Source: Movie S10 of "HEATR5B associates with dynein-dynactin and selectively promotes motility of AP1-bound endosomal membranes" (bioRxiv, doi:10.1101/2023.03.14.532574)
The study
The authors ask what the protein HEATR5B (Heatr5 in Drosophila) does in the trafficking of membranes carrying the clathrin adaptor AP1, and how this relates to the microtubule motor dynein, using human cells and Drosophila embryos.

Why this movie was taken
To view AP1 and a trans-Golgi marker together in a living syncytial blastoderm Drosophila embryo. The embryo comes from mothers homozygous for GFP-Golgin-245 (endogenously tagged; Heatr5 not mutated). It was injected with AP1γ antibody bound to Alexa555 secondary antibody. Red should be AP1γ and green Golgin-245 (colours inferred from the fluorophores, not stated in the caption). In Drosophila the Golgi consists of dispersed mini-stacks. Single panel, spinning disk confocal, channels imaged one after the other (exposures 500 ms for AP1γ, 1 s for GFP). Apical is to the top; at this stage microtubule minus ends lie apically above the nuclei and plus ends extend basally. Squares that appear mark regions and periods shown enlarged in other movies. The movie covers 879 s; frame interval and scale are not given.

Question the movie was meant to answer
How do AP1γ particles behave over time, and what spatial relation, if any, do they have to Golgin-245 structures?

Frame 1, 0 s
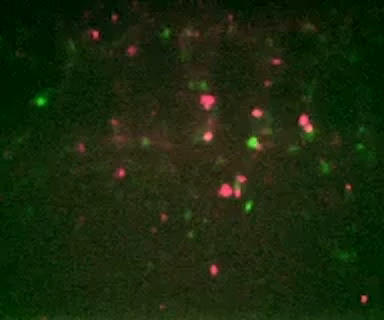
The syncytial blastoderm embryo sorts membrane cargo in a shared cytoplasm, beneath nuclei not yet enclosed as separate cells. From other work, AP1 is recruited to trans-Golgi and endosomal membranes by Arf1-GTP and phosphoinositides, where it gathers cargo and clathrin into carriers. Golgin-245 is anchored on trans-Golgi membranes by Arl1 and captures incoming vesicles. Microtubules provide the tracks: dynein would carry membranes apically, and most kinesins basally. With Heatr5 intact, the movie asks how AP1γ-positive membranes move, and whether they meet, leave or stay beside the Golgi.

At the start, Golgin-245 marks separate bodies of unequal brightness through the cytoplasm, as expected of dispersed mini-stacks. AP1γ sits on discrete puncta, the largest in the middle of the field and smaller ones reaching both apically and basally. Some lie against Golgin-245 bodies, including a small punctum touching a bright one, but many have no detectable Golgin-245 beside them. The AP1γ population is therefore probably mixed, with some at the trans-Golgi and others on endosomes or free carriers. The largest puncta could be clustered membranes, or membranes crosslinked by the bivalent antibodies. One frame cannot show transport or lasting attachment, and sequential channel capture can offset moving partners.

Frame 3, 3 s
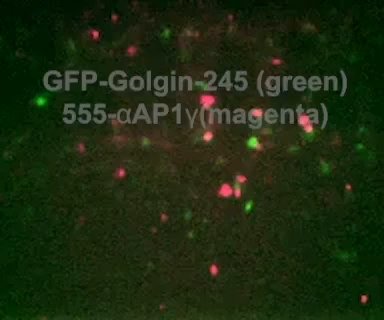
The AP1γ and Golgin-245 membranes show no change that can be read as biology. Every punctum, from the largest AP1γ clusters to the faintest dim ones, keeps its position, shape and brightness, as does the diffuse signal around them. In a living cytoplasm even untransported membranes should jitter, and motor-driven cargo in fly embryos typically covers a micrometre or more in a few seconds. The opening image is therefore probably being held while the title is shown, so this stillness is not evidence that AP1γ carriers are paused or tethered, or that their contacts with Golgin-245 bodies last.

The title does confirm the marker assignments that were inferred earlier: GFP reports Golgin-245 on the trans-Golgi, and the Alexa555-labelled antibody reports AP1γ. The mixed arrangement described at the start, with some AP1γ puncta against Golgi bodies and many apart from them, remains the starting point for judging movement.

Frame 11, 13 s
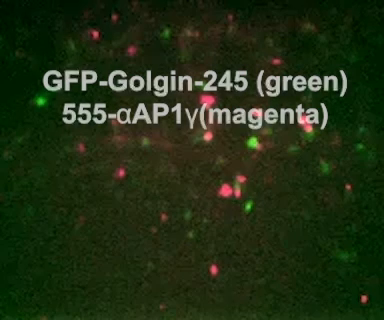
The AP1γ and Golgin-245 membranes again show no change: every punctum keeps its place, shape and brightness through 13 s while the title brightens over them. Ten seconds without even thermal jitter is not credible for membranes in living cytoplasm, which strengthens the earlier reading that a single image is being held. These seconds therefore say nothing about motor activity, tethering or how long AP1γ stays at the Golgi, and they probably do not count as time elapsed in the embryo.

The held image does offer one arrangement to follow once motion begins. In the central cluster, a dim Golgin-245 body lies between two smaller AP1γ puncta, beside a large AP1γ punctum with no obvious Golgin-245 of its own. The dim body could be a trans-Golgi element with AP1γ domains at both ends, or separate membranes that happen to be close; only shared movement or separation would tell these apart.

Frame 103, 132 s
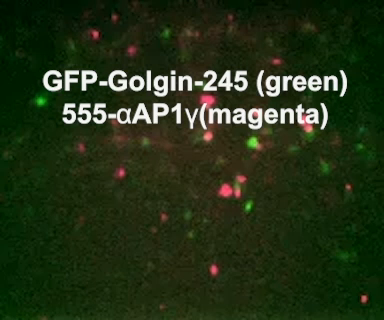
The AP1γ and Golgin-245 membranes have not visibly changed: from 13 to 132 s every punctum, and even the graininess of the cytoplasm between them, stays the same. Over two minutes, living cytoplasm would shuffle these membranes even without motors, so the held-image reading is now close to certain. The title is only just starting to dim. The embryo's own clock has effectively not started, and rates or contact lifetimes should be counted from the first real movement.

The same snapshot offers a second arrangement to follow. The rounded AP1γ punctum just apical to the central cluster seems to carry some Golgin-245 signal itself, with a faint Golgin-245 body at its side, unlike the large AP1γ puncta nearby. It is possibly AP1γ on trans-Golgi membrane, though overlap in depth could look the same. If the two signals share a membrane, they should move together.

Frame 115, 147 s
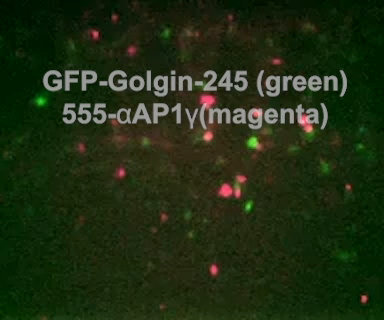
The AP1γ and Golgin-245 membranes still show no change from 132 to 147 s. Only the title fades, while each punctum keeps its position and shape, so this is the same held image and adds nothing about transport, tethering or how long contacts last.

The fading title does make one more arrangement easier to read. Apical and to one side of the bright Golgin-245 body with its small AP1γ neighbour, two AP1γ puncta lie almost end to end, and a dimmer Golgin-245 body borders the more basal one. This could be a trans-Golgi element with AP1γ membrane budding from or docked beside it, or unrelated membranes lying close together. As in the central cluster, the signals are adjacent rather than fully overlapping, which would fit AP1γ occupying a domain or compartment next to the Golgin-245 membrane. A shift between the sequentially captured channels could also produce that offset, so the test remains whether the partners move together.

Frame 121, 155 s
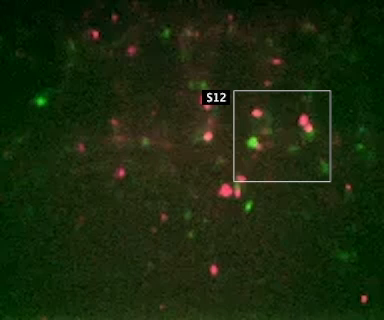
The AP1γ and Golgin-245 membranes still have not moved: every punctum still holds its place and shape at 155 s, so this remains the same snapshot and no embryo time can be counted.

With the title gone, more of the arrangement is readable. A pair of dim Golgin-245 bodies lies just apical to the large AP1γ punctum above the central cluster (now partly hidden by the label), and faint AP1γ signal lies between that punctum and the rounded one basal to it. These were already present at 0 s, before the title came up, so they have not newly formed. The faint signal could be small carriers or out-of-focus membrane.

The S12 square encloses both adjacent arrangements noted earlier, the bright Golgin-245 body with its small AP1γ neighbour and the end-to-end AP1γ pair bordering a dimmer body, plus an AP1γ punctum apical to the bright body. The authors presumably chose it for AP1γ behaviour near the Golgi, but no contact, departure or transport is visible yet.

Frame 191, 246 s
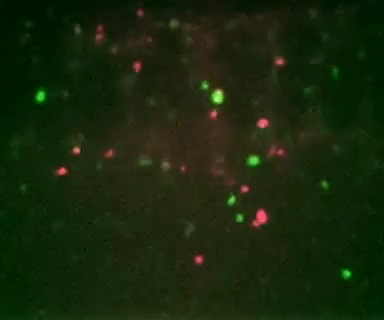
AP1γ membranes now move: the held image ends just after 155 s, and from there each labelled second is about 1.2 s in the embryo. In S11 an AP1γ punctum makes a round trip to a Golgi element. Probably the rounded punctum noted earlier, it lies well basal by 209 s, turns, runs apically and touches the basal end of a Golgin-245 body at 220 s. It then leaves basally and is well clear by 238 s, while the Golgi body moves apically, keeping a little AP1γ at its own apical end. Contact without lasting fusion, and the reversal, fit brief docking of a cargo served by opposing motors, though no motor is visible. The body also brightens and enlarges, probably by entering focus.

S12 shows the other outcome. As the end-to-end pair separates, the more basal AP1γ punctum keeps its Golgin-245 partner from 158 to 194 s while both shift basally, apically, basally and apically again. They therefore travel as one, tethered or sharing a membrane, before both fade by about 200 s. The bright Golgi body there drifts basally as small AP1γ puncta come and go around it.

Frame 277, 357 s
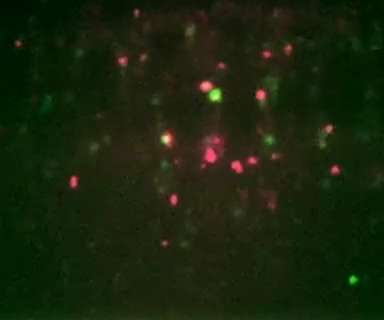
AP1γ membranes keep moving and regrouping around nearly fixed Golgi elements. The brightest Golgin-245 body, the one that had enlarged earlier, stays bright and barely shifts. An AP1γ punctum appears apical to it by 319 s, touches it at about 323–328 s, draws back apically until about 349 s and lies against it again from 354 s. A dim Golgin-245 neighbour is hidden while AP1γ is close and is seen again when it withdraws, so that neighbour is overlain rather than lost. Repeated approach to a stationary Golgi element fits docking attempts, although shifts in depth could contribute.

Basal to that body, AP1γ puncta give way to two large clusters by 301 s. By 339 s only the more basal one remains clear. Clustering or fusion is possible, but the upper cluster may simply have left the plane.

One contact is longer-lived: an AP1γ–Golgin-245 pair at one side persists from 319 to 357 s and drifts slightly apically together, though AP1γ changes side. That suggests tethering, or one membrane with separate domains. The bright Golgi body from S12 dims almost in place by 290 s, probably leaving focus.

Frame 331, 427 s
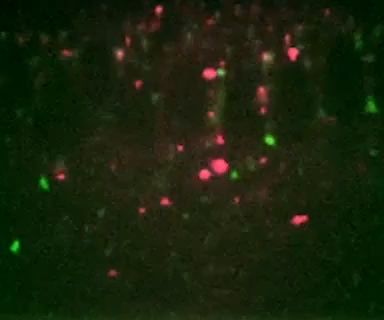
AP1γ membranes keep associating with Golgi elements and parting, and one pair travels before it separates. The longer-lived pair noted earlier moves basally as a unit from 357 to about 377 s, then AP1γ fades from it and Golgin-245 dims by 383 s. Shared movement supports tethering or a common membrane, even though it does not last.

At the brightest Golgi body, the apical AP1γ punctum parts by 375 s, comes near again at about 390 s and is clear from about 400 s. Meanwhile a second AP1γ punctum comes up from the basal side, touches the body at 390 s and drops back by 396 s, another brief visit. The body dims from about 385 s and stretches along the apicobasal axis, leaving a faint streak by 427 s. It could be tilting, leaving focus or being drawn out; a small Golgin-245 spot now touching the apical AP1γ punctum might be a fragment of it.

Centrally, AP1γ puncta gather by 392 s into a lobed mass, then resolve by 427 s into a large round punctum and a smaller one, suggesting clustering without complete fusion. Nearby, another Golgin-245 body brightens and holds position without a lasting AP1γ partner. Much of this activity runs in apicobasal files between dark areas, probably nuclei, consistent with microtubule-guided transport.

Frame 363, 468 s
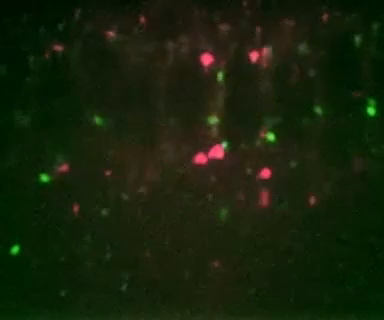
AP1γ membranes keep moving and changing partners while most Golgi elements hold position. The apical AP1γ punctum stays against its small Golgin-245 spot until about 447 s, then parts from it apically, leaving the spot nearly in place. A contact of tens of seconds followed by clean separation fits transient docking rather than one shared membrane.

Basal to the nuclei, one AP1γ punctum shifts apically from 433 to 447 s, then stalls. This is consistent with a dynein-driven run, though the motor is not visible. The central pair instead dips basally and spreads apart by 441 s, then turns apically and comes back together, with the larger punctum meeting a small Golgin-245 spot by 461 s. Reversal suggests opposing motors or a changing balance between them.

Between the nuclei, an elongated AP1γ mass appears at 433 s beside the Golgin-245 streak and fades by 454 s. The streak then resolves into separate spots, possibly by fragmentation or by elements coming into focus.

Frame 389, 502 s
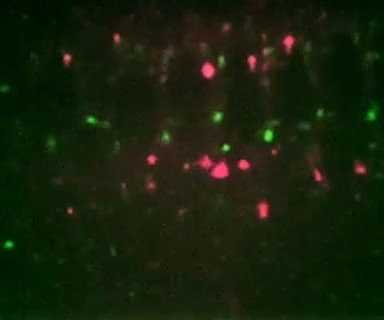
AP1γ membranes keep making contacts with Golgi elements and leaving them. The larger central AP1γ punctum touches the small Golgin-245 spot at 468 s, stretches along the apicobasal axis at 473 s and lies clear basally by 480 s. The spot shifts slightly the other way, apically, over the same seconds and is back by about 486 s, so the two separate rather than travel together. The stretching could reflect pulling on the membrane or movement during the exposure. The smaller AP1γ partner dims, a broad mass forms by 496 s, then two lobes reappear at 502 s, again favouring clustering over complete fusion.

Beside the brightest nearby Golgi body, a small AP1γ punctum stays in contact until 490 s while changing sides, then is gone by 496 s. The small punctum basal to the body at 502 s may be the same one. Sequential capture could exaggerate the side changes, but not the loss of contact.

Golgi elements are not all stationary: the apical Golgin-245 spot climbs between nuclei, drawing level with the large AP1γ punctum without overlapping it. Another AP1γ punctum, visible from 480 s, shifts apically, consistent with dynein transport.

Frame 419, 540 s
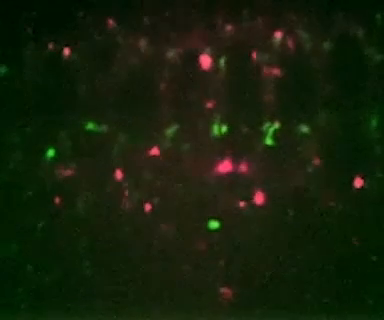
Golgi elements now rearrange without a detectable AP1γ partner, and by about 527 s several lie at one depth along the basal edge of the nuclei. The small Golgin-245 spot that an AP1γ punctum touched at 468 s climbs apically from about 510 s while the body above it shifts slightly basally; the two lie side by side by 517–520 s and remain so. Mini-stacks may be docking, though overlap in depth is possible. So this spot is less anchored than its earlier position suggested. The brightest neighbouring Golgi body already has apical arms and looks forked by about 517 s, with a hint of AP1γ at one tip by 540 s; remodelling or newly focused elements could explain this.

In the central AP1γ cluster, a satellite punctum lies close to the main mass at 514–517 s, parts by 521 s and is back against it by 534 s, again favouring reversible association over fusion. To one side, another AP1γ punctum works basally from about 504 to 530 s, slowing before it stalls, consistent with kinesin-driven movement. The large apical AP1γ punctum dips, then edges upward beside its nearly fixed Golgin-245 spot, without overlapping it.

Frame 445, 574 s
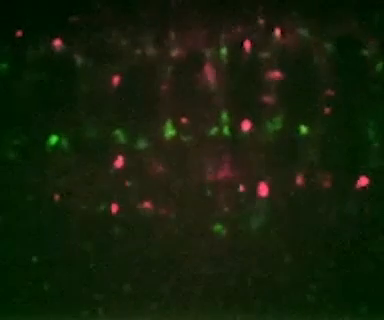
AP1γ membranes keep shuttling near Golgi elements without staying joined to them. A large AP1γ punctum appears at 552 s among the Golgi bodies basal to the nuclei and holds almost still through 574 s, close to Golgin-245 but not overlapping it; it could be paused or tethered. Nearby, a small AP1γ punctum beside a brightening Golgi body seems to give way to a faint basal streak at 562 s, then reappears at the body's side, possibly a brief excursion and return.

The two side-by-side Golgi elements become three spots by 562 s, which fits loose association or remodelling better than complete fusion. The forked body loses its arms and dims.

The central AP1γ cluster forms two similar lobes at 557 s, then smears and fades, by dispersal or loss of focus. The apical AP1γ punctum, previously edging upward, reverses: it stretches, shifts basally and dims by 574 s while its Golgin-245 neighbour rises slightly. Their opposite movement argues against a shared membrane, and the reversal suggests bidirectional microtubule transport.

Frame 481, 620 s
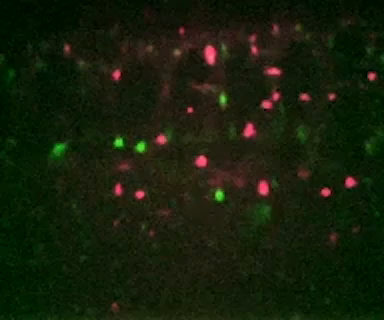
An AP1γ membrane now makes one of the closest Golgi contacts so far. By 582 s a punctum overlaps the Golgi body that had a small AP1γ punctum at its side, probably but not certainly the same one. It lies apical to the body at 589 s, overlaps again at 597 s, and is basal by 605 s, still close at 620 s as Golgin-245 fades. Staying close for about 40 s while repeatedly changing sides suggests loose tethering or repeated docking rather than a fixed shared domain, though sequential capture could exaggerate the side changes.

A Golgin-245 element stretches apically from the nearby trio, separates by 597 s and then stalls between the nuclei without visible AP1γ. Another, basal to the nuclei, also moves apically, fastest after 613 s. Golgi elements therefore also make directed moves, possibly dynein-driven.

The large apical AP1γ punctum instead moves back and forth, ending more apical, which fits opposing motors. Centrally, a compact AP1γ punctum emerges beside the diffuse mass, by coalescence or entry into focus.

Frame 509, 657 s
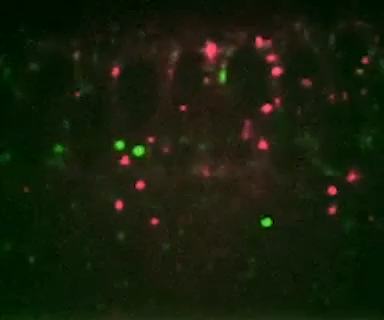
Some Golgi elements travel without AP1γ, while AP1γ membranes move past others that stay put. The Golgin-245 element stalled between two nuclei holds until about 645 s, then climbs apically through 657 s. A small AP1γ punctum lies to one side but does not overlap it. A stall followed by a directed run suggests renewed dynein-driven movement, though the motor is unseen.

The paired Golgin-245 bodies basal to the nuclei barely shift, while AP1γ puncta below them shuttle rather than climb steadily: the nearer one moves apically by about 633 s, drifts back by 644 s, rises again by 651 s and is lower at 657 s. Such to-and-fro movement fits opposing motors. Another punctum has come up to lie just basal to the pair by 657 s, without overlap. Elsewhere, AP1γ puncta form an apicobasal file along one nuclear edge and extend apically after 645 s, consistent with transport along perinuclear microtubules.

The large apical AP1γ punctum blurs at 639 s and is compact again by 657 s, while a diffuse Golgin-245 body deeper down dims, then sharpens in nearly the same place. Focus changes probably explain both better than disassembly and reassembly.

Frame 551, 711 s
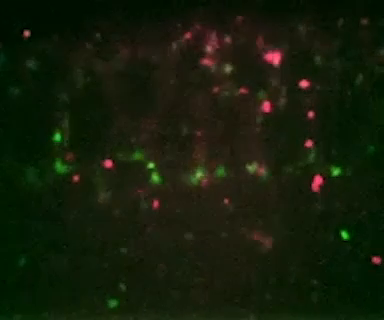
AP1γ membranes still approach and leave Golgi elements, which are themselves rearranging basal to the nuclei. Between 657 and 667 s an AP1γ punctum passes apically between the paired Golgi bodies, touching the brighter one on the way, and leaves both in place. At one side, two AP1γ puncta draw together beneath a Golgin-245 body; the upper one touches it by 693–702 s, then the pair lies to its side by 711 s, while the body shifts little. Deeper down, another punctum moves basally to meet a stationary Golgi body at 684 s, but Golgin-245 and later AP1γ fade, so loss of focus hides the outcome.

Centrally, AP1γ and Golgin-245 stay close from about 666 s; AP1γ shrinks as Golgin-245 brightens, possibly through AP1γ leaving or a focus change. The brightest Golgi body gives way to a chain of spots, and a neighbouring element divides into two that separate along the apicobasal axis, suggesting remodelling. By 711 s Golgi bodies again lie in a row at the basal edge of the nuclei.

The Golgi climb between nuclei ends: the element dims and appears more basal at 666 s. Along the nuclear edge, upper AP1γ puncta gather into an apical mass while the one below holds still.

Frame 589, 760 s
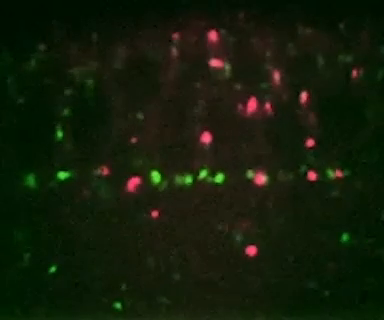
An AP1γ membrane meets a Golgi element, and AP1γ then departs from that element apically. In the central group, AP1γ overlaps a Golgin-245 body at about 728–734 s. At 737 s only dim AP1γ lies to its side, and at 739 s a larger AP1γ punctum touches its apical edge, parts from it by 742 s, runs apically until about 752 s and then pauses. If this is one punctum it shifted around the body before leaving; a second punctum arriving is also possible. The Golgi body stays bright and in place, so most of its Golgin-245 membrane does not leave with AP1γ. This fits an AP1γ compartment docking transiently and then being carried off, probably by dynein. Budding from the Golgi is also possible.

A neighbouring AP1γ punctum behaves differently: it stays against its Golgi body throughout, mostly basally and partly overlapping, as AP1γ brightens. Contacts therefore vary in length, perhaps with tethering.

Basally, a large AP1γ punctum moves away from the nuclei until about 736 s, then turns apically, consistent with opposing motors. The apical mass at the nuclear edge elongates and shifts basally, as does the top punctum of the nearby file until about 736 s, so that earlier apical gathering was temporary.

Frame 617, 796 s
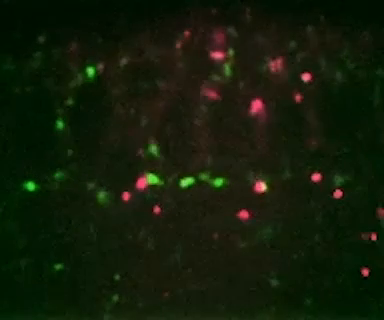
AP1γ membranes keep reversing direction along the apicobasal axis while the Golgi bodies basal to the nuclei barely move. The punctum that left its Golgi body apically is not carried steadily away: it drifts basally from 767 to 778 s without rejoining the Golgi, then turns and runs apically, fastest from 785 to 796 s, ending dimmer and smeared. This fits dynein regaining dominance over an opposing motor. A faint Golgin-245 trace trails it at 790 s, possibly a little Golgi membrane or a nearby element. The large basal punctum also moves basally until 778 s, then probably returns apically, though it is lost at 790 s.

Contact duration still varies. The neighbouring AP1γ punctum stays against its Golgi body throughout, favouring tethering or a shared membrane. Another AP1γ punctum moves sideways to the first Golgi body in the row by about 785 s and remains there. A smaller AP1γ punctum appears beside it at 790 s and separates by 796 s, perhaps by splitting off. A Golgin-245 spot above that body may have left it or entered focus.

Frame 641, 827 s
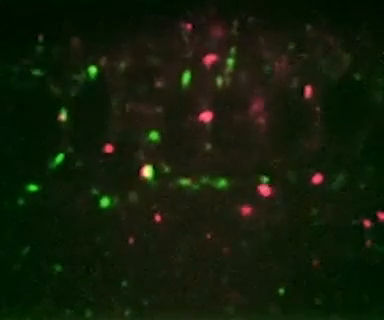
The two most persistent AP1γ-Golgi contacts now go opposite ways. At the first body in the row, the AP1γ punctum is side by side with Golgin-245, drops slightly basally at 807 s, then closes in and overlaps from 817 s, and both signals shift a little apically by 827 s. That favours docking becoming close attachment, perhaps even a shared membrane. In the longer-lived pair further along the row, AP1γ instead slides basally as Golgin-245 dims into a small apical spot, so the contact is loosening, or the Golgi body is leaving focus.

The AP1γ punctum that ran apically probably returns basally by 807 s, then hovers, so dynein's renewed dominance was brief.

Golgi elements also move without obvious AP1γ: one jumps apically between 796 and 801 s and then drifts slightly back, while another, elongated one appears at 817 s and edges apically. Their motion therefore does not seem to require a visible AP1γ partner.

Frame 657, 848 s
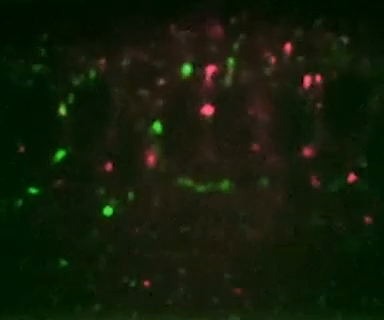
An AP1γ membrane now crosses a Golgi element and parts from it apically. In the pair whose contact seemed to be loosening, AP1γ moves up from the basal side, overlaps Golgin-245 at 832–835 s, lies mainly apical to it by 838 s and is separate by about 840–843 s. It then dims and is lost by 848 s, so its later course is unknown. The Golgin-245 spot dims but stays in place, so AP1γ probably docked briefly and was then pulled away, perhaps by dynein, although budding remains possible.

The other close pair does the opposite. AP1γ and Golgin-245 overlap and move apically together from about 825 to 835 s, by roughly a quarter of the distance between nuclei, which supports firm tethering or a shared membrane. By 838 s Golgin-245 has almost vanished while a dimmer AP1γ punctum remains; separation, loss of the marker or a change of focus could explain that.

Transport is not uniformly apical: an AP1γ punctum beside a nucleus moves basally, faster after 838 s, consistent with kinesin-driven movement. In the apical file, the upper AP1γ punctum shows a second lobe below it by 831 s, and the two are nearly joined by 848 s, suggesting reversible clustering.

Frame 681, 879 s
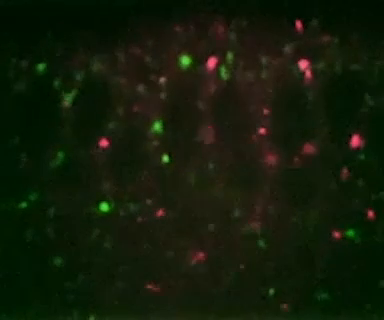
AP1γ membranes keep moving separately from most Golgi elements to the end of the movie. A large AP1γ punctum between two nuclei runs basally from about 851 to 863 s, consistent with kinesin-driven movement, then hovers until 876 s. By 879 s only a dim patch marks its place; leaving focus is likelier than sudden disassembly. Basal to the nuclei, another AP1γ punctum sharpens and runs apically between about 858 and 866 s, then slips back. Near the surface, the two side-by-side AP1γ puncta form one mass by 858 s, then show two lobes again from 869 s, supporting reversible clustering.

The row-like Golgi element basal to a nucleus fades in place, while the bright Golgi body nearby hardly moves. Another Golgi body, between nuclei, shifts apically without visible AP1γ and then drops back. A late AP1γ punctum draws level with another Golgi body without overlapping it.

Overall, AP1γ membranes move both ways along the apicobasal axis and contact Golgin-245 membranes for varying times. Some leave the Golgi element behind, while other touching pairs travel together for a while. Docking and tethering explain this best, but some shared membrane or budding remains possible. Without a motor marker or a Heatr5-mutant comparison, this movie cannot assign either protein's role.

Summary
In the shared cytoplasm of this embryo, AP1γ-positive membranes move along the apicobasal axis, probably on microtubules, among dispersed Golgi mini-stacks marked by Golgin-245. One image is held until 155 s; embryo time starts there, each later labelled second being about 1.2 s. AP1γ puncta run, pause and reverse, while Golgi bodies move less: over about 12 s of embryo time, tracked AP1γ puncta moved at least a fifth of the distance between nuclei along this axis in about 14% of intervals, Golgin-245 bodies in 3%. Apical runs (209–220 s, 433–447 s, 785–796 s) fit dynein and basal runs (222–238 s, 851–863 s) fit kinesin, though no motor is visible here.

AP1γ puncta repeatedly meet Golgi bodies. Some leave them behind, whereas other touching pairs travel together before separating or fading. AP1γ puncta also cluster and separate again. Some Golgi elements move without detectable AP1γ. From about 527 s, and again by 711 s, several Golgi bodies lie in a row at the basal edge of the nuclei, with AP1γ near them and in files between nuclei. Both membrane types persist to the end.

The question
The movie answers the question partly. AP1γ particles move both ways, pause and reverse, and most are separate from Golgin-245 at any moment; about 11% of bright puncta overlap Golgin-245 signal, against about 2% expected by chance. Two outcomes follow contact. In one, AP1γ visits and leaves: it touches a Golgi body at 220 s and returns basally, and it crosses another at 832–843 s. In the other, the pair moves as a unit (158–194 s, 357–377 s, 825–835 s). Transient docking, with tethering in some cases, explains both. In mammalian cells golgin-245 captures vesicles made using AP1 [PMC5807400], so capture is plausible.

The movie does not settle whether AP1γ docks, buds, shares a membrane or merely passes at another depth. Focus changes and sequential capture limit tracking. Motor and Heatr5 roles are untested here; in the study's companion movies AP1γ puncta stay more basal after a function-blocking dynein antibody, and in Heatr5-mutant embryos, than in controls, which supports dynein for apical transport.

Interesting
1. Golgi elements make directed moves without visible AP1γ (589–597 s, 645–657 s). Mini-stacks may recruit motors independently of AP1. I am fairly sure of the movement, less of its cause. Tracking Golgin-245 after dynein or kinesin-1 inhibition, and after AP1 depletion, would test this.

2. AP1γ membranes cluster and separate again (392–427 s, 514–534 s, 858–869 s). This could be tethering without complete fusion. I am moderately sure of the pattern, but bivalent antibodies could crosslink membranes and puncta can overlap in depth. Endogenously tagged AP1, imaged quickly in three dimensions with an endosomal marker, would tell these apart.

3. Touching AP1γ and Golgi membranes can travel together, and can change sides while staying close (825–835 s; 582–620 s). They may be tethered, perhaps by a golgin, while motors pull on either partner. I am fairly sure of the shared movement but unsure of the side changes, because sequential capture can shift partners. Simultaneous two-colour imaging would check both, and loss of Golgin-245 or Arl1 should shorten contacts if tethering explains them.

